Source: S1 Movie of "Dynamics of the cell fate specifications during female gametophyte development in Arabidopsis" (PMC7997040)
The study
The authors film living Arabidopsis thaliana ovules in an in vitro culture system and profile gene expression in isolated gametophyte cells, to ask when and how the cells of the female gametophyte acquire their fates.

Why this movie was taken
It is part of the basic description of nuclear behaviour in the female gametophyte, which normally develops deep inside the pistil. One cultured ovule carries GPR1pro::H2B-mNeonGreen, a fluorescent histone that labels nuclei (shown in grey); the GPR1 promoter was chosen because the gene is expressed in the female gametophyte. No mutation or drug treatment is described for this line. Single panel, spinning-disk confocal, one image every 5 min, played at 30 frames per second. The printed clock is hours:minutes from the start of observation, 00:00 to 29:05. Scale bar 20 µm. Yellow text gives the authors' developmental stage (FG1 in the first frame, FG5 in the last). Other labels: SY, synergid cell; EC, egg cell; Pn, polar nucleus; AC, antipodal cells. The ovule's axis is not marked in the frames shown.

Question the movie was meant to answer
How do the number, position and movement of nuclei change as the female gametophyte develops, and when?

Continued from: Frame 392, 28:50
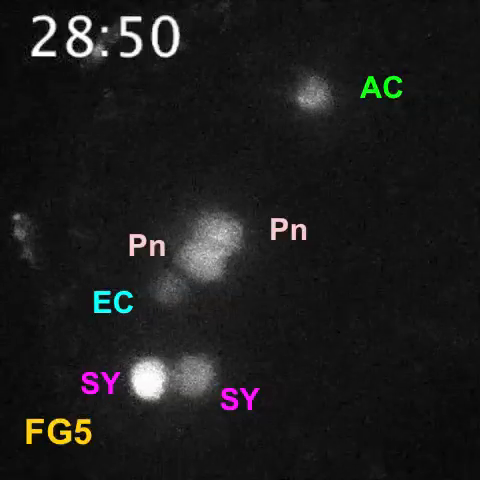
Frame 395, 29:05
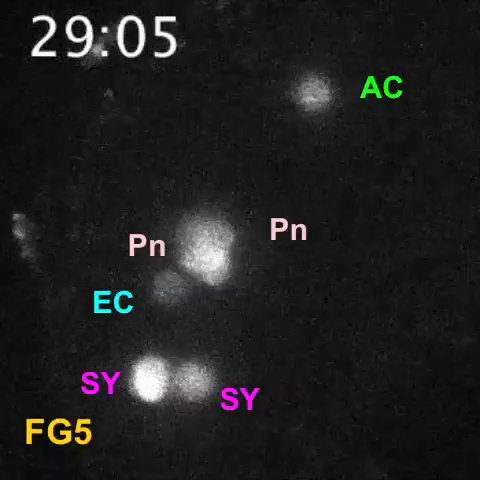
The central cell keeps its polar nuclei paired and turning against each other, and the movie ends before they visibly fuse. The line joining them swings by roughly 35° in 15 minutes, mostly after 28:55: the nucleus farther from the egg moves about 2.5 µm across the cell and its partner less than 1 µm the opposite way. The egg, synergid and antipodal nuclei hold their places, so this is local rotation, probably driven by actin, microtubules or cytoplasmic flow, all unlabelled.

The centres stay close to 5 µm apart, and the waist has softened on one side while a notch remains on the other. The brighter patch within the pair is probably where the two nuclei overlap in depth, so tilt explains this better than fusion. From other work, Arabidopsis polar nuclei fuse at the next stage, FG6, before fertilisation [PMC3778002].

The egg and synergid nuclei keep their polarised layout. The brighter synergid nucleus lengthens slightly along the cell, perhaps under local force. The third antipodal nucleus was never resolved, so eight nuclei remain inferred.

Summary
The female gametophyte builds its cells by dividing nuclei in shared cytoplasm, then repositioning them. H2B-mNeonGreen shows one FG1 nucleus at 00:00; the first anaphase comes at 03:15. The sisters jostle 8 to 10 µm apart for five hours, then separate steadily from 08:40, reaching 27 µm before a near-synchronous second mitosis (anaphase 13:00). The pairs then move on from 28 to 37 µm by 14:40. A central vacuole and microtubules probably drive this polar placement; both are unlabelled. At FG4 each sister pair first tightens, then parts. All four nuclei condense together, and the third mitosis segregates chromosomes at about 20:15, beginning FG5. From about 22:05 to 22:15, one polar nucleus from each pole moves toward the middle; they meet by about 23:40 and remain paired but apparently unfused at 29:05. Meanwhile the egg nucleus moves toward the polar pair and away from the synergid nuclei, giving the egg apparatus its polarised layout. Membranes are not visible here; in a membrane-marked ovule from the same study they form within about 80 minutes of the third mitosis, before the polar nuclei converge.

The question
This movie answers it largely, but not completely, for one cultured ovule. Nuclear number rises from one to two (03:15), four (13:00) and probably eight (20:15), with roughly 10 and then 7 hours between mitoses. No more than seven outlines were ever resolved at once; the third antipodal nucleus never was. Major movements occur in interphase: polar separation (08:40 to 12:15, with a further 9 µm by 14:40), sister spacing (mainly 16:35 to 18:05), polar-nucleus convergence (about 22:05 to 23:40) and egg–synergid separation (25:10 to 28:50). Frames 07:25, 17:40, 23:15 and 29:05 show the successive layouts. Depth, cell boundaries and driving forces remain unresolved, and fate commitment cannot be read from position.

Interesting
1. Nuclei separate in bursts of two kinds. The two FG2 nuclei wait five hours before parting, and FG4 sisters part only after first drawing together, yet the two poles move apart again straight after the second mitosis. Vacuole or cell growth may move the poles while microtubules space sisters. Timing is fairly certain; cause is not. Image a tonoplast or microtubule marker alongside H2B and a cell-cycle reporter, then briefly depolymerise microtubules.

2. Polar nuclei take turns moving: the egg's sister swings back first (22:05 to 22:30), the antipodal-side one then makes most of the travel until 22:55, the egg's sister makes most of the final approach, and its partner moves again to 24:00. Each may be transported or anchored separately. Confidence is moderate, because depth was not measured. Track them in 3D with actin and microtubule markers, and sever the cytoplasm between them by laser.

3. H2B fades in the egg nucleus from about 23:30, to well under half by 27:30, while one synergid nucleus stays near saturation. The antipodal signal falls too. Promoter activity may diverge between these cells, but depth or dilution is as likely, so confidence is low. Compare with a constitutive histone in another colour, using z-stacks across many ovules.

